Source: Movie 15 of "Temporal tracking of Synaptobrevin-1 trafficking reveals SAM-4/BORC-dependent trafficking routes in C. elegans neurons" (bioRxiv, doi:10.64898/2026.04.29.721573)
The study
The authors follow newly made Synaptobrevin-1 (SNB-1), a synaptic vesicle protein, in touch receptor neurons of living, anaesthetised L4 worms. With the RUSH system, SNB-1 is held in the endoplasmic reticulum (ER) by a streptavidin hook until the worm is fed biotin, which releases it. They ask which compartments it then passes through, and when.

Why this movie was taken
It tests the role of SAM-4/Myrlysin, a subunit of the BORC complex. The animal is a sam-4(0) mutant, allele js415, filmed 20 min after biotin feeding. The view is a small crop of the PLM cell body, in one merged panel. Green is SNB-1::SBP::eGFP; magenta is CTNS-1::mCherry, a lysosomal protein; green and magenta signal in the same place looks white. The two colours were taken one after the other on a spinning-disk microscope, at 3.2 frames per second; playback is 10 frames per second. The file has 123 frames, about 38 s at that rate. Scale bar 1 µm. No clock is printed.

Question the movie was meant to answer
Without SAM-4, do moving SNB-1 compartments in the cell body carry the lysosomal protein CTNS-1 at 20 min after biotin feeding, or not?

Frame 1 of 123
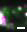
The PLM touch neuron makes SNB-1 in the ER of its cell body and exports it through the Golgi, after which carriers take it toward the axon. Feeding biotin frees the hooked SNB-1 as a wave, so 20 min later the neuron should hold a mix of ER, Golgi and post-Golgi SNB-1. CTNS-1, a cystine transporter, marks lysosomes and related compartments. In other work, BORC promotes ARL-8 activity on lysosomes and synaptic vesicle precursors, which helps couple them to kinesins. Without SAM-4, SNB-1 might fail to share carriers with lysosomal proteins, or might share them but sort or move abnormally; this movie tests the sharing.

At the start, SNB-1 and CTNS-1 already coincide in several places. A small compartment carries strong SNB-1 with apparent CTNS-1, and another at the crop's edge is intense in both. A large, saturated mass on the opposite side also contains both, with a CTNS-1-rich flank that is probably lysosomal; clustered organelles or Golgi could contribute to the mass. Beside it lies hazier, SNB-1-dominated signal, perhaps ER or Golgi membrane not yet emptied. Coarse colour blocks make faint overlap unreliable, and one frame cannot show which compartments move. The useful test is whether both proteins travel together.

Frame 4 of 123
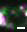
Without SAM-4, the neuron still moves a small compartment that appears to carry both SNB-1 and CTNS-1. Over about 0.9 s, this compartment shifts roughly 0.2 µm away from the large mass, in small steps that keep the same general direction. The mass and the dimmer compartment between them barely move, so drift of the worm is unlikely. Averaging about 0.2–0.25 µm/s, the movement is slower than typical sustained UNC-104/kinesin-3 transport in axons; a brief or hindered motor run, or biased diffusion in the crowded cell body, could explain it. In the last step a fainter body bulges out beside the bright compartment at the crop's edge, reaching toward the small one; a carrier may be leaving that compartment or entering the view past it.

The mixed signal persists as the small compartment moves, early support for SNB-1 and CTNS-1 sharing a carrier. By the end, CTNS-1 seems to lie partly along its leading side, but the coarse colour blocks are enough to make that offset, so it need not mean the proteins are separating. The hazy SNB-1 beside the mass persists, with no carrier visibly leaving it.

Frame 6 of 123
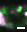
A second, SNB-1-rich carrier comes in from beside the bright compartment at the crop's edge and runs past the small mixed compartment toward the large mass. The faint bulge seen at the edge advances about 0.5 µm in the first 0.3 s and 0.4 µm in the next (roughly 1.2–1.7 µm/s), in one direction. The two compartments overlap on the way and look like one bent body about 0.7 µm long, but two separate spots fit it at every step. A microtubule motor suits this speed, whether the carrier left the edge compartment or passed it from out of view. The small compartment gives back about half of its earlier outward shift as the carrier passes, so a glancing contact or a shared pull is possible.

SNB-1 dominates the newcomer's tint, with a faint CTNS-1 fringe facing the mass. Yet the newcomer shines brighter than SNB-1 alone could in this display, so it probably carries CTNS-1 too. The fringe lies toward the dim, CTNS-1-leaning compartment ahead, which could supply it; coarse colour or movement between the two exposures could also do so.

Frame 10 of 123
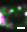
The SNB-1-rich carrier clears the small mixed compartment and keeps running toward the large mass, so the bent shape was two compartments crossing. The carrier covers about 0.9–1 µm in 1.25 s, mostly at 0.7–1 µm/s and more slowly in the last step. Such a directed run fits a microtubule motor better than diffusion; dynein is a guess, because neither microtubule polarity nor the axon exit is visible. The small compartment drifts back by little more than 0.1 µm. Since the carrier was on this course before the two met, a tubule undergoing fission is unlikely.

The carrier's CTNS-1-tinted fringe is at least partly the dim mixed compartment ahead of it, which itself slides 0.2–0.3 µm toward the mass before the two overlap. The carrier may push it, or both may follow the same microtubules. By its third step the carrier looks pale and is brighter than SNB-1 alone could be, so it probably carries both proteins while moving without SAM-4, with SNB-1 in excess. Bleed-through between channels cannot be fully excluded.

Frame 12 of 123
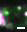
The SNB-1 traveller keeps running toward the large organelle mass and now enters the SNB-1 haze beside it. It covers about 0.7 µm in 0.6 s, roughly 1.1 µm/s, so the slower step before this was not the end of the run. Two consecutive steps of similar size and direction strengthen the case for a microtubule motor, still probably dynein. The mass and the small mixed compartment hardly move, which excludes drift of the worm.

The dim mixed compartment is no longer where it lay before the traveller came, and the reddish fringe ahead of the traveller fits its being carried or pushed along before the two overlap. In the last frame the traveller looks strongly SNB-1-dominated, but colour around so bright a haze is coarse. Its brightness still exceeds what SNB-1 alone could give, so it probably keeps CTNS-1 as it travels, with SNB-1 in excess. The traveller remains distinct from the mass, so no delivery or fusion is shown.

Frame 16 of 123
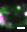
The neuron's SNB-1 traveller reaches the large organelle mass and stops as a separate carrier. It makes a last step of about 0.65 µm in 0.3 s (roughly 2 µm/s), then loses its distinct outline at the mass's upper end over the next second. That burst fits a microtubule motor, though the jump assumes one carrier. The SNB-1-bright cap there fades and turns creamy, then white. The carrier may have docked or fused with CTNS-1-containing membrane, but it could equally have moved behind the mass, out of focus or past the crop's edge; colour mixing beside so bright a mass cannot by itself show what it carried.

A faint focus, not clear there before, now sits on the near side of the haze where the traveller had been. It is about as bright as the dim compartment that lay roughly 0.9 µm farther out, so the run probably swept that compartment along and left it here; Golgi or ER membrane is an alternative. The small mixed compartment shifts under 0.1 µm, and its centre remains mixed. It therefore keeps SNB-1 and CTNS-1 together without SAM-4, although its present stillness leaves its own transport untested.

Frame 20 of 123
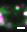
The neuron keeps SNB-1 and CTNS-1 together in the small mixed compartment, which now creeps toward the large organelle mass. It moves about 0.15 µm in 1.25 s (roughly 0.1 µm/s), far slower than the traveller. The bright mixed compartment and the body beside it at the crop's edge shift the same way by nearly as much, and the mass retreats slightly, so slow drift of the whole cell body explains most of this creep. A tethered or confined organelle riding on that drift fits better than a motor run.

The compartment stays pale and mixed through most of this creep, supporting sharing, but drift does not test joint transport. In the last frame, CTNS-1 appears on one side and SNB-1 on the other; the edge compartment shows a similar tint split at the same moment, pointing to coarse colour rather than sorting. No carrier visibly re-emerges from the mass, so the traveller's fate remains unresolved, while the SNB-1 haze and the faint focus in it persist.

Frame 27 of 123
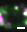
The neuron brings a CTNS-1-leaning compartment that also appears to carry SNB-1 up beside the bright mixed compartment at the crop's edge. It is barely detectable at first, then strengthens and extends about 0.2–0.3 µm into view over the last 1.5 s, while its bright neighbour stays nearly still. A late endosome or lysosome could be arriving slowly, or the neighbour could be extending a bud; rising into focus would look similar. Its pale, mixed signal suggests that the two proteins share membrane without SAM-4, though glare from the neighbour may contribute. Further along that edge, an SNB-1-rich body brightens; it carries a smaller share of CTNS-1 but not none, so the proportions differ between compartments.

The small mixed compartment creeps another 0.13 µm toward the large mass in 2.2 s (about 0.06 µm/s), about twice as far as its neighbours drift, consistent with tethering or confined diffusion. Its two-sided tint disappears almost at once, supporting an imaging cause rather than sorting; it remains mixed and slightly SNB-1-dominated. Nothing visibly leaves the mass.

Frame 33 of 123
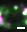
The CTNS-1-leaning compartment at the crop's edge moves in further against its bright mixed neighbour, and the two now form one continuous body with a CTNS-1-leaning lobe. Most of the change comes within the first 0.6 s: the lobe brightens, turns from pinkish to nearly white, then keeps a pale CTNS-1 tint for over a second. Strong SNB-1 in the lobe makes neighbour glare a weaker explanation and supports sharing without SAM-4, although saturation hides the true ratio. A late endosome or lysosome may be docking or fusing with an SNB-1 compartment, but a growing bud, or two organelles overlapping below the resolution limit, would look the same.

The small mixed compartment and this edge body each shift by up to 0.1 µm toward the side of the large mass in 1.9 s, and the mass recedes slightly the same way. Such parallel creep fits continued slow drift of the cell body rather than independent motor runs. No new directed carrier appears, so joint transport gains little support.

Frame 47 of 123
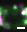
Without SAM-4, SNB-1 and CTNS-1 stay together in the paired body at the crop's edge, but their balance shifts. Over the first 2 s or so the CTNS-1-leaning lobe turns nearly white, with a shallow notch against its round neighbour. In the last second the lobe becomes SNB-1-leaning, while the neighbour ends faintly CTNS-1-tinted. The two organelles could be rotating or sliding past each other, or more SNB-1 membrane could be coming into view behind them. Mixing after fusion is less supported, because the notch and unequal tints argue against one uniform compartment; saturation and coarse colour prevent a firm choice.

The edge body and the SNB-1-rich body beside it move about 0.1–0.15 µm toward the large mass in 4.4 s, and the small mixed compartment somewhat less. The mass slips slightly out of view the same way, so the slow drift of the whole cell body continues. No motor-like run appears, so joint transport remains untested here.

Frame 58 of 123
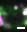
Without SAM-4, the paired SNB-1/CTNS-1 body at the crop's edge stays mixed and probably still contains two organelles. Their outlines blend within about 0.6 s, but a notch returns by the end, favouring overlap or focus change over fusion. The SNB-1-leaning tint I read as a shifting balance does not last, so sliding or membrane exchange need not be invoked.

The pair moves back about 0.1–0.15 µm from the large mass, mostly in the first 0.6 s, and the small mixed compartment follows by about half that. This shared reversal supports passive cell or cytoplasmic movement over motor transport.

The faint focus in the SNB-1 haze, probably the dim compartment swept there by the traveller, first extends away from the mass, then ends about 0.3 µm from its starting point, closer to the mass. It could be weakly moving, or a flexing Golgi or ER tubule; its CTNS-1 content is uncertain. The small compartment's late CTNS-1-tinted flank is one frame of coarse colour, so it does not show sorting.

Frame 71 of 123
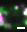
Without SAM-4, the neuron keeps two distinct organelles in the paired body at the crop's edge, and both still carry SNB-1 and CTNS-1. From about 2 s in, the smaller lobe leans intermittently toward CTNS-1, while its round neighbour stays white to slightly SNB-1-leaning. This unequal composition argues further against fusion with complete mixing, though the difference is small in such bright signal.

At the upper end of the large mass, where the traveller disappeared, the cap shifts from SNB-1-rich to a paler, more evenly mixed tint for about 2 s. The mass extends about 0.1 µm further into view over this interval, so its CTNS-1-containing membrane sliding into the cap with the drift is the simplest reading; a separate organelle arriving there cannot be excluded.

The pair and the small mixed compartment shift about 0.1 µm the same way, favouring whole-cell movement. The small compartment's renewed two-sided tint lies across a border between colour blocks, so it says nothing about how its proteins are arranged. The faint focus in the SNB-1 haze bends but does not leave, more like a flexing tubule or tethered carrier. No directed run appears.

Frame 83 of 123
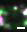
A compartment rich in SNB-1 comes into view at the upper end of the large organelle mass, probably released from it or from Golgi membrane beside it. In the last 0.6 s or so, the bright, pale cap there gives way to an intense SNB-1 body about 0.2–0.3 µm farther into the SNB-1 haze. This could be the earlier traveller leaving again, a new carrier, or membrane sliding in from outside the crop. SNB-1 dominates its tint, but it is brighter than SNB-1 alone could appear, so it probably carries some CTNS-1; one short step from so bright a mass cannot show joint transport.

The edge pair and the small compartment creep about 0.1 µm back toward the mass, again more like passive drift than transport. The small compartment keeps a CTNS-1 tint on the side away from the mass and an SNB-1 tint on the other, but the divide stays with the colour blocks rather than following its movement, so this is not evidence of sorting. The SNB-1-rich body farther along the edge dims for about 0.6 s, then recovers and moves slightly into view, still with a lower share of CTNS-1 than the pair.

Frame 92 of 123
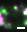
The SNB-1-rich body at the upper end of the large mass moves further into the cell body and becomes a compact, rounded compartment. It travels about 0.4 µm in 2.8 s (roughly 0.15 µm/s), while the mass and the small mixed compartment barely move, so this is not whole-cell drift. A hindered motor run is possible, but so is a Golgi or tubular element sliding into view, and SNB-1 signal still links it to the crop's edge, so the release I suggested is unproven.

This body stays SNB-1-dominated throughout, but it remains brighter than SNB-1 alone could be. Its CTNS-1 signal is about half its SNB-1 signal, about twice the share in the surrounding haze. So it probably carries CTNS-1 with SNB-1 in excess, unless strong SNB-1 bleeds into the other channel. A paler tail on its leading side is the faint focus that has long sat in the haze, which the body is now approaching.

The small compartment's two-sided tint persists across the same colour-block border while it is nearly still, so it gives no evidence of uneven protein distribution.

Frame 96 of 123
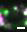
The neuron keeps moving the SNB-1-rich body deeper into the cell body, away from the large mass's upper end. It advances about 0.3 µm in 1.25 s (roughly 0.25 µm/s, somewhat faster than before), with its largest step last. The small mixed compartment and edge pair shift by under 0.1 µm, so drift cannot explain most of the advance. An SNB-1 band still connects the body to the crop's edge, so a motor may be drawing out a tubule from Golgi or endosomal membrane rather than carrying a free vesicle; no fission is visible.

The body runs onto the faint focus lying ahead of it, and by the end the two overlap in one broader patch, so their colours cannot be told apart. The patch is SNB-1-dominated but still brighter than SNB-1 alone could be. The absence of a clear CTNS-1 fringe in front shows little at this low speed, which would hardly separate the two exposures. The small compartment stays mixed, with the same two-sided tint.

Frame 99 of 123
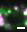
The neuron now carries the SNB-1-rich body clear of the faint focus and away from the membrane at the large mass's upper end. It advances about 0.35–0.4 µm in 0.9 s (roughly 0.4 µm/s) in three similar steps, while the edge pair stays still. This steady, faster run makes a microtubule motor more likely, although its identity cannot be told. The body becomes smaller and rounder, with a dimmer gap behind it. The fainter lobe left near the mass lies where the focus sat before the body reached it, so the body probably passed over a stationary organelle rather than thinning out a tubule; weak SNB-1 still surrounds the body, so a fine connection cannot be excluded.

SNB-1 still dominates the body, but it now stands alone and remains brighter than SNB-1 alone could be, with a CTNS-1 share of roughly 0.6 of its SNB-1 signal. That supports joint movement of the two proteins without SAM-4, with SNB-1 in excess. The pale, slightly CTNS-1-tinted flank on its leading side adds little, since coarse colour could produce it. The small compartment barely moves and turns nearly white, supporting sharing there too.

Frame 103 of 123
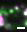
Without SAM-4, the neuron has brought the SNB-1-rich body further from the large mass, but its run now stalls. The body advances about 0.2 µm in the first 0.6 s (roughly 0.3 µm/s), then under 0.1 µm in the next 0.6 s. Over the whole interval the small mixed compartment shifts nearly 0.1 µm in a similar direction, but the mass and edge pair stay still, so whole-cell drift accounts for little. The motor may have detached, met an opposing pull or reached a crowded region. The body stays round and the gap behind it widens, favouring a free carrier over a drawn-out tubule, though dim SNB-1 still lies between it and the membrane left behind.

The stall helps test sharing: once the body is nearly still, exposure delay can hardly separate the two proteins. It keeps a CTNS-1 signal about 0.6 of its SNB-1 signal and is brighter than SNB-1 alone could appear, while the small compartment is nearly white. The carrier therefore probably holds both proteins, with more SNB-1 relative to CTNS-1 than its neighbour; some bleed-through from strong SNB-1 remains possible.

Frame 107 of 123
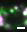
Without SAM-4, the SNB-1-rich body no longer makes clear runs but keeps creeping deeper into the cell body. It advances only about 0.07 µm in 1.25 s, while the mass, edge pair and small mixed compartment shift roughly 0.05–0.08 µm the opposite way, gradually and together, as expected from whole-cell movement. Against these neighbours it gains roughly 0.15 µm, so "stall" was slightly too strong. A weakly engaged or opposed motor, or confined diffusion, would fit. Dim SNB-1 still lies behind it, leaving fission unproven.

The body stays SNB-1-dominated with a steady, lesser CTNS-1 signal and no lasting flank, so its composition does not change while it lingers. The small compartment remains mixed. Its faint CTNS-1 fringe now faces the mass, opposite to before, and blurs by the end; as the compartment has been moving back and forth across a colour-block border, this need not reflect its membrane. The two come closer but do not touch.

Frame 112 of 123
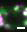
The neuron brings the SNB-1-rich body into contact, or at least unresolved overlap, with the small mixed compartment. After about 0.6 s of near-stillness and a small step, the body turns toward the compartment and covers roughly 0.5 µm in two steps (about 0.8 µm/s), while the mass and edge pair barely move. A re-engaged microtubule motor fits best, though tethering to the compartment could help pull it in. Little SNB-1 remains in the gap behind, making a free carrier more likely than a drawn-out tubule.

The body stays SNB-1-dominated until it meets its mixed partner, and it remains brighter than SNB-1 alone could be, so it probably brings some CTNS-1 along in this run. The two then form one elongated object about 0.7 µm long, with a brighter SNB-1 end and a paler end, and the partner shifts about 0.1 µm ahead of the newcomer. Docking, early fusion or simple overlap would all look like this. The partner's loss of whiteness probably reflects SNB-1 glare and coarse colour rather than CTNS-1 loss.

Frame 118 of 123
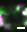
Without SAM-4, the neuron keeps the SNB-1-rich body and its mixed partner together after contact, and they now creep as one object. Within about 0.3 s the bent pair straightens, its SNB-1-rich end swinging in under the paler end, and it then stays a single oval about 0.5–0.6 µm long. This persistence favours docking or early fusion over chance overlap, but two vesicles this close could not be resolved.

The joined object moves about 0.2 µm farther from the large mass in 1.9 s (roughly 0.1 µm/s), while the edge pair shifts slightly the opposite way, so whole-cell drift cannot explain the movement. A hindered motor, confined diffusion or rearrangement within the pair could.

The object stays SNB-1-dominated, with a paler, CTNS-1-richer side that varies between frames but stays away from the mass. This supports slow joint movement of the two proteins. However, the pale side probably came from the partner, so it says little about what the arriving carrier held.

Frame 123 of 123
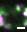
Without SAM-4, the neuron holds the joined object almost still, and its membrane keeps two ends of unequal composition. For about 1.6 s the end nearer the large mass stays SNB-1-rich, while the far end stays pale and probably holds a larger share of CTNS-1. This polarity favours docking, or fusion without full mixing, over complete fusion, although a single uneven organelle would look similar. The early-fusion option is therefore weaker, and the object moves too little to test joint transport further.

The edge pair creeps about 0.1 µm away from the mass (under 0.1 µm/s), while the joined object and the mass hardly move. Whole-cell drift cannot explain this, so local cytoplasmic movement or a weak motor pull is likelier. Its notch blurs and returns, consistent with two organelles.

Overall, SNB-1 and CTNS-1 share compartments without SAM-4, and both moving carriers probably held CTNS-1 with SNB-1 in excess, at a lower share than the small mixed compartment. The proportions clearly vary; the movie cannot show whether losing SAM-4 changed them without a matched wild-type comparison.

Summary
In this PLM cell body without SAM-4, SNB-1 released from the ER lies in haze (probably residual ER or Golgi), in small compartments and in a large mass shared with CTNS-1. From 0 to 0.9 s a small mixed compartment creeps outward. From about 0.9 s an SNB-1-rich carrier comes in beside the bright compartment at the crop's edge, runs past the small one and crosses about 3 µm to the mass at roughly 0.5–2 µm/s, arriving by about 4 s; its fate is unresolved. A dim compartment on its path probably moves with it into the haze. From about 6.5 s a CTNS-1-leaning organelle pairs with a bright mixed one at the crop's edge, and the two probably remain separate. From about 25 s an SNB-1-rich body emerges beside the mass, probably on a motor, passes a faint focus in the haze, pauses near 32 s, then meets the small mixed compartment by 34.7 s. They stay together to the end (38 s), with unequal ends. Slow drift of the whole cell body explains most of the remaining creep.

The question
Probably yes, in varying proportions. Both moving SNB-1 carriers (frames 4–13 and 83–112) look SNB-1-dominated, yet each is brighter than SNB-1 alone could appear in this display. Their CTNS-1 signal above background is about 0.5–0.75 of their SNB-1 signal, against about 0.25–0.45 in the haze and 0.9 in the small mixed compartment. The second carrier keeps this share when nearly still (frames 103–107), so delay between exposures does not create it. The small mixed compartment also moves briefly (frames 1–4). Two-sided tints on it fall on a border between coarse colour blocks and are not evidence of sorting. Bleed-through and saturation limit the answer. Mixed carriers are known in wild-type PLM neurons (PMC11081264), so one mutant animal cannot show what SAM-4 loss changed.

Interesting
1. An SNB-1-rich carrier meets a mixed compartment and stays with it for over 3 s (frames 112–123). SNB-1 and lysosomal proteins might come together by carriers meeting as well as by leaving the Golgi together. Association is fairly sure, fusion unsure. Simultaneous two-colour imaging with photoactivated SNB-1 would show whether it spreads into the partner.

2. The edge pair keeps two lobes with slightly unequal SNB-1 and CTNS-1 for much of the movie (frames 27–123). In mammalian cells Arl8b helps bring the HOPS tethering complex to lysosomes (PMC4432227), so docking without mixing might reflect lost BORC activity. This is a guess. Contact durations could be compared in wild type, *sam-4*, *arl-8* and HOPS mutants, with super-resolution imaging.

3. A carrier still makes a motor-like run without SAM-4 (frames 4–13), and a dim compartment on its path shifts about 0.9 µm the same way. In axons, losing SAM-4 shortens vesicle runs without slowing them (PMC4199485), so a fast run is not surprising. Directed movement is fairly sure, the motor and any towing unknown. Imaging *sam-4* with *unc-104* or dynein mutants, plus a microtubule-polarity marker, would test this.

